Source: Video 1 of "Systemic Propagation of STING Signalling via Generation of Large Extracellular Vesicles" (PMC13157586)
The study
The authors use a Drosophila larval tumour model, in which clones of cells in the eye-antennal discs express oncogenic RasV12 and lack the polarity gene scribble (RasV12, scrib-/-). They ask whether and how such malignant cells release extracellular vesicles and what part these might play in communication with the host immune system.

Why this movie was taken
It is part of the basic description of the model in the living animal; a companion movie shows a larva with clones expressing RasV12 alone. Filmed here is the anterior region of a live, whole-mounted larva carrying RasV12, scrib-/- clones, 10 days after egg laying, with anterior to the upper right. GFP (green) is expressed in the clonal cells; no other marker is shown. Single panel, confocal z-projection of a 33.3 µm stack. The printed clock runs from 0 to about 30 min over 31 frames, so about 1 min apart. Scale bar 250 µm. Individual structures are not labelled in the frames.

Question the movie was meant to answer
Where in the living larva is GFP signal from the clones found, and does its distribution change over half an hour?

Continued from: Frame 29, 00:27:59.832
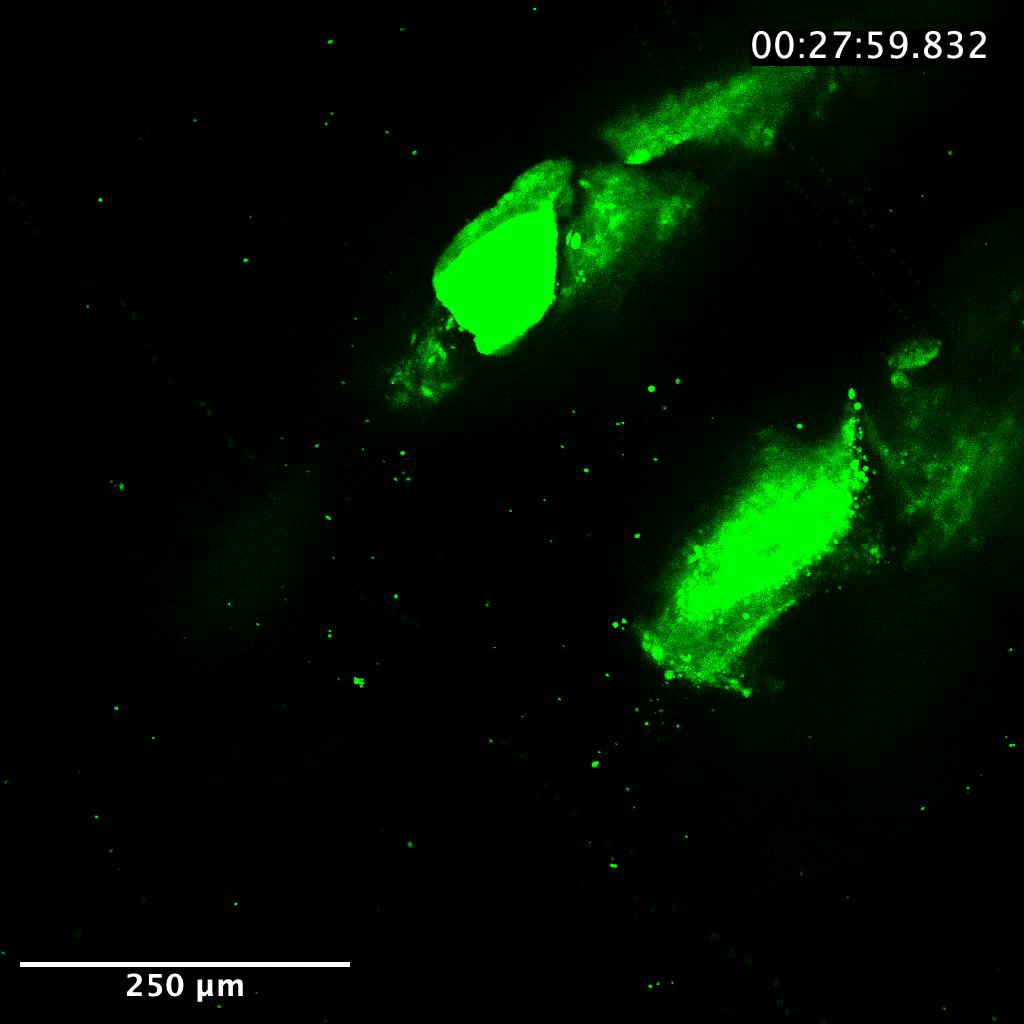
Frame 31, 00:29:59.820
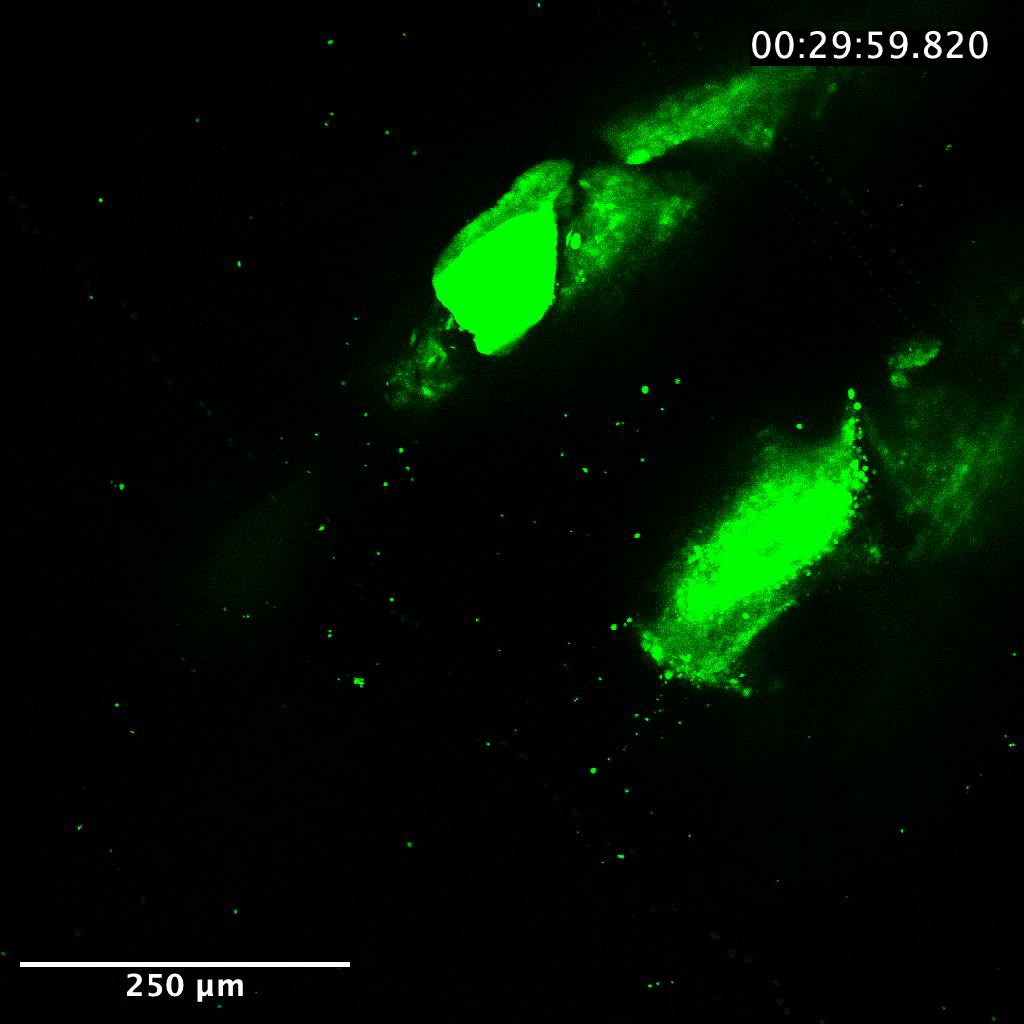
Some loose GFP-positive particles keep their courses to the end, so directed transport remains likelier than diffusion alone. The bright particle behind the first mass moves about 10 µm posteriorly and another, much farther back, about 15 µm, while the punctum far behind the second mass creeps forward by about 7 µm. Between the masses, the brightest particle moves about 5 µm posteriorly as its neighbour stays fixed. Local haemolymph flow and crawling haemocytes both still fit.

The anterior lobe of the second mass dims further and shows oblique, parallel streaks where granules were clearer before. A slightly different depth, perhaps with folded epithelium or elongated cells, explains this better than reorganisation within two minutes.

Over the half hour, the two cores stay in place while the lobes fade as the imaged depth shifts, and puncta become more numerous, chiefly within about 120 µm of the clones and behind them. Their presence fits tumour-derived material outside the discs. A particle at the first mass's posterior tip did move off the tissue and stay off it, but in projection that is not proof of release, and the movie shows no uptake by immune cells.

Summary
In this model, RasV12 drives growth while loss of Scribble disrupts polarity. Other work links the pair to invasive overgrowth and larval life prolonged up to 15 days [PMC8396170], consistent with this larva at day 10. Clonal GFP fills two large masses, probably the paired eye-antennal discs, with scattered puncta, mostly 1.5–3 µm across, around them.

The bright cores and the rounded bodies along the second mass's cleft stay in place from 0 to 30 min. Presumed denticle rows show far posteriorly by about 4 min and extend forward from about 12 min. The second mass's anterior lobe loses about two thirds of its signal by 30 min and the tissue around its posterior hollow also fades, so its visible outline shrinks. Fixed puncta keep their brightness, so a shift in depth explains this better than bleaching or cell loss.

Puncta behave separately: some stay fixed, some wobble, and a few keep one heading throughout. Tracks with clear net movement run posteriorly more than three times as often as anteriorly. A particle left the first mass's posterior tip after 12 min and stayed off it; a speck left the second mass's anterior lobe by 16 min but turned back by 20 min. Slow local haemolymph flow and crawling haemocytes both remain possible.

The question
The movie answers this partly. GFP is concentrated in two masses, with dimmer lobes, a faint posterior patch and many isolated puncta well away from the clones (0 min onward). Over half an hour the cores do not relocate, whereas individual puncta do (compare 0, 8, 16, 24 and 30 min). Puncta 50–120 µm from the clones rise from about 9 to 33, most steeply at 20–24 min, while those farther away rise only from about 26 to 34. That pattern would suit material accumulating near the tumour, but the depth shift happening then prevents reading it as proven spread. No release from a clone is proven, because the projection hides depth, and no uptake by immune cells is seen. The companion RasV12 larva shows almost no such puncta, which argues against ordinary autofluorescence, though it was younger (day 6) and its display and depth may differ. Without a second marker, the puncta cannot be assigned to vesicles, cell fragments or haemocytes, and some might lie outside the cuticle in the mounting fluid.

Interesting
First, rounded bodies roughly 3–8 µm across line the second mass's cleft throughout. They could be extruded or dying cells, or large blebs, held against the tissue. Their presence is clear but their identity is a guess; membrane, nuclear and cleaved-caspase Dcp-1 labels would test it.

Second, some puncta travel persistently. One beside the first mass moves about 80 µm posteriorly in 30 min, one far behind it about 110 µm, and a bright one behind it about 75 µm between 18 and 30 min; one far behind the second mass goes about 45 µm forward. Single steps are small enough for diffusion, but such distances are not. The heart pumps haemolymph forward through the aorta and it returns through the open body cavity [PMC11925464], so the posterior bias could be weak return flow; this is a guess. Faster imaging with a haemocyte marker such as Hml-DsRed, plus injected inert beads, would separate crawling from flow.

Third, a body of about 5 by 7 µm appears behind the second mass at 22 min and moves about 45 µm posteriorly by 30 min, while fine specks there become more numerous. It could be a detached tumour cell, a large fragment or a haemocyte carrying GFP, but it came up from another depth and its origin was not seen. Deeper stacks with drift correction, plus nuclear and haemocyte labels, would test this.

